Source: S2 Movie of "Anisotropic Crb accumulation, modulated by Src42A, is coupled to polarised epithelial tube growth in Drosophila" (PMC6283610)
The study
The authors ask how the growth of tubular organs is controlled and oriented, using the tracheal (respiratory) system of Drosophila embryos. They study the apical polarity protein Crumbs (Crb) and the kinase Src42A, using imaging of fixed and live embryos and photobleaching (FRAP).

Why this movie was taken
It is a control FRAP recording at one longitudinal cell junction (within about 30° of the tube's long axis) in the dorsal trunk, the main tracheal tube, of a stage 16 btlGal4; CrbGFP-C embryo in lateral view. Src42A is not altered. The single grey channel is GFP-tagged Crb. Confocal, 63x oil objective, 1.5 zoom; each frame is an average projection of several sections 1 µm thick (4 in the methods). About 10 pre-bleach scans precede a high-power laser bleach of a small region; scans then follow every 10 s for a stated 10 min (the file has 53 frames). The caption says a white arrow marks the junction. Sample movement in xy was corrected by software. No clock or scale bar is evident in the first and last frames.

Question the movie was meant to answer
Does Crb-GFP signal return at a bleached longitudinal junction, and if so how much and how fast?

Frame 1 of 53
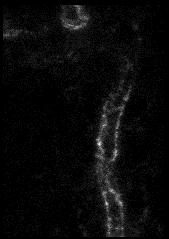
The dorsal trunk is a single-layered epithelial tube whose cells face the lumen with their apical surfaces, and at stage 16 it is still lengthening. Crumbs is a transmembrane protein that specifies apical identity and promotes apical membrane growth. It concentrates in the subapical region, next to the adherens junctions, so Crb-GFP traces the cells' apical outlines. Here those outlines appear as long, beaded lines running along the tube, joined by fainter transverse ones, consistent with apical faces stretched along the axis. The beading suggests that Crumbs is unevenly distributed or clustered, although noise adds to it.

In other work, Crumbs is continually endocytosed, recycled and delivered to the membrane. Bleaching destroys fluorescence without removing the protein, so any returning signal must come from unbleached Crb-GFP, by diffusion along the membrane or by vesicle delivery; new synthesis probably contributes little in ten minutes. The extent of recovery reports the mobile fraction, and its speed the exchange rate. With Src42A intact, this longitudinal junction sets the reference.

Crb-GFP is now present along most longitudinal contacts. The dim, diffuse stretch between two well-outlined regions could be apical membrane outside the imaged sections or an already bleached zone. This is probably the pre-bleach baseline, but one frame cannot establish that.

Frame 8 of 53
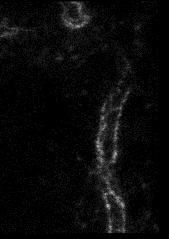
Crumbs stays in place: the cells keep essentially the same apical outlines across these scans, and no junction abruptly loses its Crb-GFP. This supports reading the interval as pre-bleach baseline, in which delivery of Crumbs to the junctions probably balances its removal. A steady total cannot show how fast individual molecules exchange, which is why the bleach is needed.

The brightest cluster on one longitudinal junction looks less prominent, while Crb-GFP remains along that contact and at the rounded end of the neighbouring outline. Individual beads vary from scan to scan, so noise or small focus shifts could explain this as well as Crumbs redistribution.

The diffuse stretch between the two outlined regions neither fills in nor sharpens lastingly. That weakens the earlier idea of an already bleached zone, unless its Crumbs were largely immobile; apical membrane seen face-on or slightly out of focus is likelier. The tube shows no measurable elongation over this short interval.

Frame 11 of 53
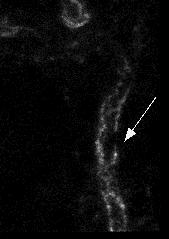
The junction has just lost its fluorescent Crumbs over a short stretch. Crb-GFP ran continuously along this longitudinal contact up to the preceding scan, then disappeared in a single step at the arrow. Such an abrupt, local loss is the laser bleach, not endocytosis, and it confirms that the earlier scans were baseline. Crumbs itself is presumably still there, but dark. The two flanking segments stay aligned and have not sprung apart, which argues against the laser having cut a junction under tension, though no second marker confirms this.

The bleach also removed roughly half of the fainter, diffuse signal beside the junction, inside the cell outline. That signal is probably Crumbs on the lumen-facing apical membrane, the "apical free region" described in this tissue (PMC5517075), so the nearest apical membrane is partly dark too.

The gap still has fairly sharp ends, and the bright cluster just beyond it persists, so Crumbs has not visibly spread in from the flanks by this first post-bleach scan. In other epithelia, Crumbs is held by its cytoplasmic partners and by contacts between its extracellular domains, which could slow lateral diffusion. The flanks, apical membrane farther away and intracellular vesicles all remain possible sources of unbleached Crb-GFP. The opposite junction keeps its signal and can serve as an internal reference.

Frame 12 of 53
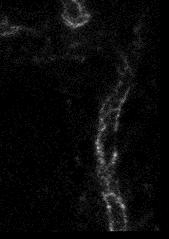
Crumbs has not visibly repopulated the bleached stretch about ten seconds later: the gap in the longitudinal junction stays close to background, and its flanks still end in much the same places. The opposite junction and the bright cluster just beyond the gap keep their Crb-GFP, so the darkness is not a general loss of focus or signal.

A membrane protein diffusing freely would probably have begun to blur the edges of a micrometre-scale gap by now. Their persistence therefore suggests that most junctional Crumbs is tethered or clustered, though without a scale bar and with this much noise a small mobile fraction could be missed. If recovery comes, it may depend more on slower exchange, such as vesicle delivery or release from clusters, but one interval cannot tell these apart. The transverse contact above the gap and several beads look crisper, a change within the earlier scan-to-scan flicker and not evidence of Crumbs redistribution.

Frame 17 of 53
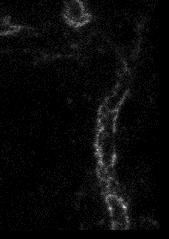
Crumbs exchanges slowly at this junction: about a minute after the bleach, the Crb-GFP line itself is still almost empty, at roughly 15% of its earlier contrast, and the flank on the far side from the bright cluster ends about where it did. What has begun to return is the diffuse signal beside the junction, inside the cell outline, which has climbed from its bleached low while the same region beside the unbleached flank stayed level.

That signal probably comes from the lumen-facing apical membrane, so Crumbs there may exchange faster than Crumbs held at the junction. In other work on this tissue, a fast recycling route was proposed to serve mainly that membrane and a slower Rab11 route mainly the subapical region (PMC5517075); diffusion across the apical face would look the same here. A faint extension from the bright cluster into the gap in the last two scans is barely above the noise. No separate spot has appeared and lasted in the middle of the gap, so these scans offer no direct sign of vesicle delivery there.

The opposite junction remains well labelled, so general photobleaching does not explain the dark gap. The neighbouring cell outline blurred for one scan and then returned, which points to brief movement or defocus, not Crumbs remodelling.

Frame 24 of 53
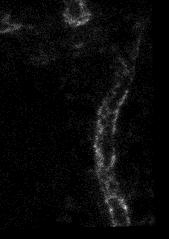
Crumbs is now returning to the junction itself, gradually and along the whole bleached stretch. A little over two minutes after the bleach, the Crb-GFP line stands at rather more than a quarter of its earlier contrast, against about 15% a minute earlier. It is still so faint that single scans show mostly gap, with a short extension from the bright cluster appearing in some of them.

Taken over several scans, the part of the gap near the bright cluster, the middle and the part near the other flank carry similar signal, and neither flank has advanced. That is not the pattern expected if Crumbs crept in only from the ends. It leaves room for supply from vesicles or from the apical membrane beside the junction, whose diffuse signal has stopped rising. Lateral diffusion could also smooth the profile over this time, and no lasting spot marks delivery, so the route is unresolved.

Most junctional Crumbs still appears retained, perhaps by cytoplasmic partners or clustering. The opposite junction keeps its Crb-GFP and has not brightened. The unbleached flank gained slightly, while the transverse contact fades between scans, probably from small focus shifts that could contribute a little to the gain.

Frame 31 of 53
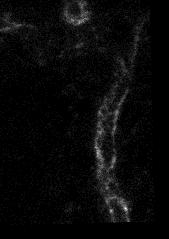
Crumbs is reconnecting the two flanks. A little over three minutes after the bleach, a thin, faint line of Crb-GFP spans most of the former gap along the original junction. Its visibility flickers from scan to scan, but the signal has risen gradually over this interval to nearly two fifths of the earlier contrast, so the return is real and not one noisy scan. About 30% of what the bleach removed has come back. The line remains much dimmer than the flanks or the opposite junction, so most of the fluorescent Crumbs has not been replaced.

Its continuity suggests that the junction itself survived the bleach and is regaining Crumbs in place. Signal along the whole stretch, rather than a bright front advancing from either flank, leaves room for delivery from vesicles or nearby apical membrane as well as lateral spread. At this noise level, the two cannot be separated. The flanks and opposite junction have not brightened over these scans, and the diffuse signal beside the gap has not risen further, so a general gain in signal is an unlikely explanation, although a slight focus shift could contribute.

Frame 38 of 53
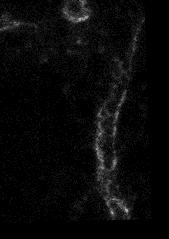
Crumbs keeps its foothold in the bleached stretch but accumulates little more. About four and a half minutes after the bleach, the thin line of Crb-GFP still joins the flanks; it recurs through most of this interval, with beads that come and go. Its persistence strengthens the case for real return, yet it stays clearly dimmer than the flanks and shows no steady gain over the last 70 seconds.

This fits a small exchanging pool that has already contributed much of its signal, with most junctional Crumbs still retained. A continuing slow rise hidden by noise would look similar, so a plateau is not established. Neither flank advances as a front, and no lasting spot marks vesicle delivery.

The cell's rounded end beside the bright cluster is more sharply outlined in the latest scan. Nearby outlines and the diffuse region sharpen too, so a small focus shift is likelier than new Crumbs delivery there.

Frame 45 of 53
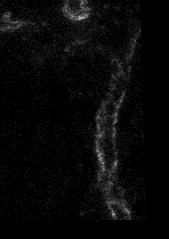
Crumbs persists in the bleached stretch without an obvious further rise: more than five and a half minutes after the bleach, a thin Crb-GFP line still links the flanks along the original contact. It now contrasts less with its surroundings, but mainly because the bright cluster, the flanks and the opposite junction have dimmed, so the narrower difference should not be read as faster recovery. The opposite junction has lost about a tenth of its signal and is no longer a steady reference, but it remains stronger than the refilled stretch, so return is still incomplete.

The transverse contact at the cell's rounded end and the arched outline of the next cell also become indistinct, while a neighbouring Crb-labelled structure changes shape and the ring-like profile beyond the trunk brightens. General photobleaching would dim everything together, so this uneven pattern points to a small tilt or focus shift of the trunk more than to photobleaching or Crumbs loss.

The persisting line still fits a small exchanging pool beside a largely retained one. Whether exchange has plateaued or continues slowly cannot be settled while the reference itself is changing.

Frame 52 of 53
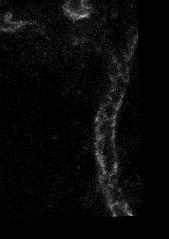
Crumbs has only partly repopulated the junction by nearly seven minutes after the bleach. A thin Crb-GFP line still joins the flanks and recurs through these scans at a little over two fifths of its original contrast, fainter than the bright cluster and the unbleached opposite junction. Any gain over the last minute is within the noise.

The transverse contact at the cell's rounded end, indistinct earlier, returns as a continuous curve and then weakens again. That reversal supports a focus or tilt change over loss of Crumbs. The opposite junction stays about a tenth dimmer than just after the bleach, so direct comparison with it overstates recovery.

Overall, the movie supports slow, incomplete exchange: about a third of the lost signal has returned, while much junctional Crumbs probably stays retained by partners or clustering. Measured against the opposite junction, the figure would be nearer two fifths or slightly more. A rise that is levelling off, with a half-time of roughly one and a half to two and a half minutes, describes these scans, but a slower component could continue beyond this recording. Lateral spread and vesicle delivery remain unresolved. One noisy junction gives only an estimate of the mobile fraction, and it cannot show what Src42A contributes without altered-Src42A recordings.

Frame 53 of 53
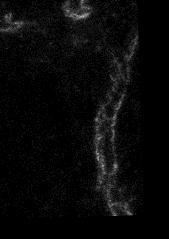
Crumbs shows no further net change at the junction in this last ten-second step. About seven minutes after the bleach, the thin Crb-GFP line still joins the flanks along the original contact. It remains fainter than the bright cluster just beyond it and than much of the opposite junction. The beads along that opposite junction have sharpened while the transverse contact at the cell's rounded end has softened again, which is within the earlier flicker and is not Crumbs remodelling.

The recording therefore ends with recovery visible but incomplete. Most of the gain appeared over the first few minutes, and no clear rise followed. A small exchanging pool beside a largely retained one remains the likeliest reading. Very slow turnover of the whole pool would look similar over this period, so the Crb-GFP that has not returned should not be called permanently immobile.

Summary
The dorsal trunk is an epithelial tube whose cells place Crumbs in the subapical region facing the lumen. There Crb-GFP outlines long, beaded contacts running along the tube. In the pre-bleach scans (frames 1–10, about 100 s), Crumbs held a steady pattern, probably with delivery balancing removal. At frame 11 a short stretch of one longitudinal junction abruptly went dark, which is the bleach; it also dimmed the diffuse apical signal beside it. At about 10 s the gap was nearly empty with sharp ends, so Crumbs did not spread freely from the flanks. Within the first minute the diffuse signal began to return while the junctional line did not. From about 1 to 3 min the line itself returned gradually and along the whole stretch, without a front from either flank. It then persisted to the end, about 7 min after the bleach, with little or no further rise. The contact kept its course throughout. Slow, partial exchange beside a largely retained pool is the likeliest explanation. Lateral spread and vesicle delivery cannot be separated.

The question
Largely answered for this one junction. Crb-GFP does return, but slowly and incompletely. The contrast of the junctional line fell to about 15% of its pre-bleach value (frames 11–17), reached about 28% by 2 min (frames 21–24), 39% by about 3 min (frames 29–32), and 45% in the last five scans. That is about a third of the lost signal, with a half-time of roughly 1.5–2.5 min if it is levelling off; a continuing slow rise is not excluded. Against the opposite junction the recovered share would be nearer 40–45%, but that junction dims by about a tenth late in the movie while a ring-like profile outside the trunk brightens, so tilt or focus inflates it. The file holds only about 7 min after the bleach, not the stated 10. Many junctions would be needed for a firm mobile fraction. The role of Src42A is untested here.

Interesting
1. The diffuse signal beside the junction begins to return within the first minute (frames 12–17), before the junctional line does. Crumbs on the lumen-facing membrane may exchange faster than the junctional pool, as would fit the separate fast and slow recycling routes proposed for this tissue (PMC5517075). Confidence is low to moderate, because the signal is weak and could include out-of-focus light. Bleaching the free apical face and the junction separately, with Rab4 or Rab11 function reduced, would test it.

2. Crumbs returns along the whole junction without a clear front from either flank (frames 18–32). This could mean delivery from vesicles or nearby apical membrane. Confidence is low, because diffusion could also smooth the profile. Bleaching gaps of different lengths would test it, since diffusion should slow with length.

3. Crumbs looks stronger and more continuous on longitudinal contacts than on the transverse one (frames 1–22), but in this cell the transverse contact still reaches roughly three quarters to nine tenths of the brightness of the longitudinal junction that was bleached. It could be enriched by orientation, favouring axial growth. Confidence is low, since the transverse contact fades with focus. Full-depth stacks normalised to E-cadherin or a membrane marker would test it.

4. The ring-like Crb-labelled profile and the trunk move apart by about a third of the bleached cell's length between frames 1 and 53, while that cell's outline keeps its length within a few per cent. Neighbouring tissues probably shift or tilt without measurable stretching of this cell. I am fairly sure of the displacement, less of its cause. Volumetric imaging with a tracheal marker would test it.

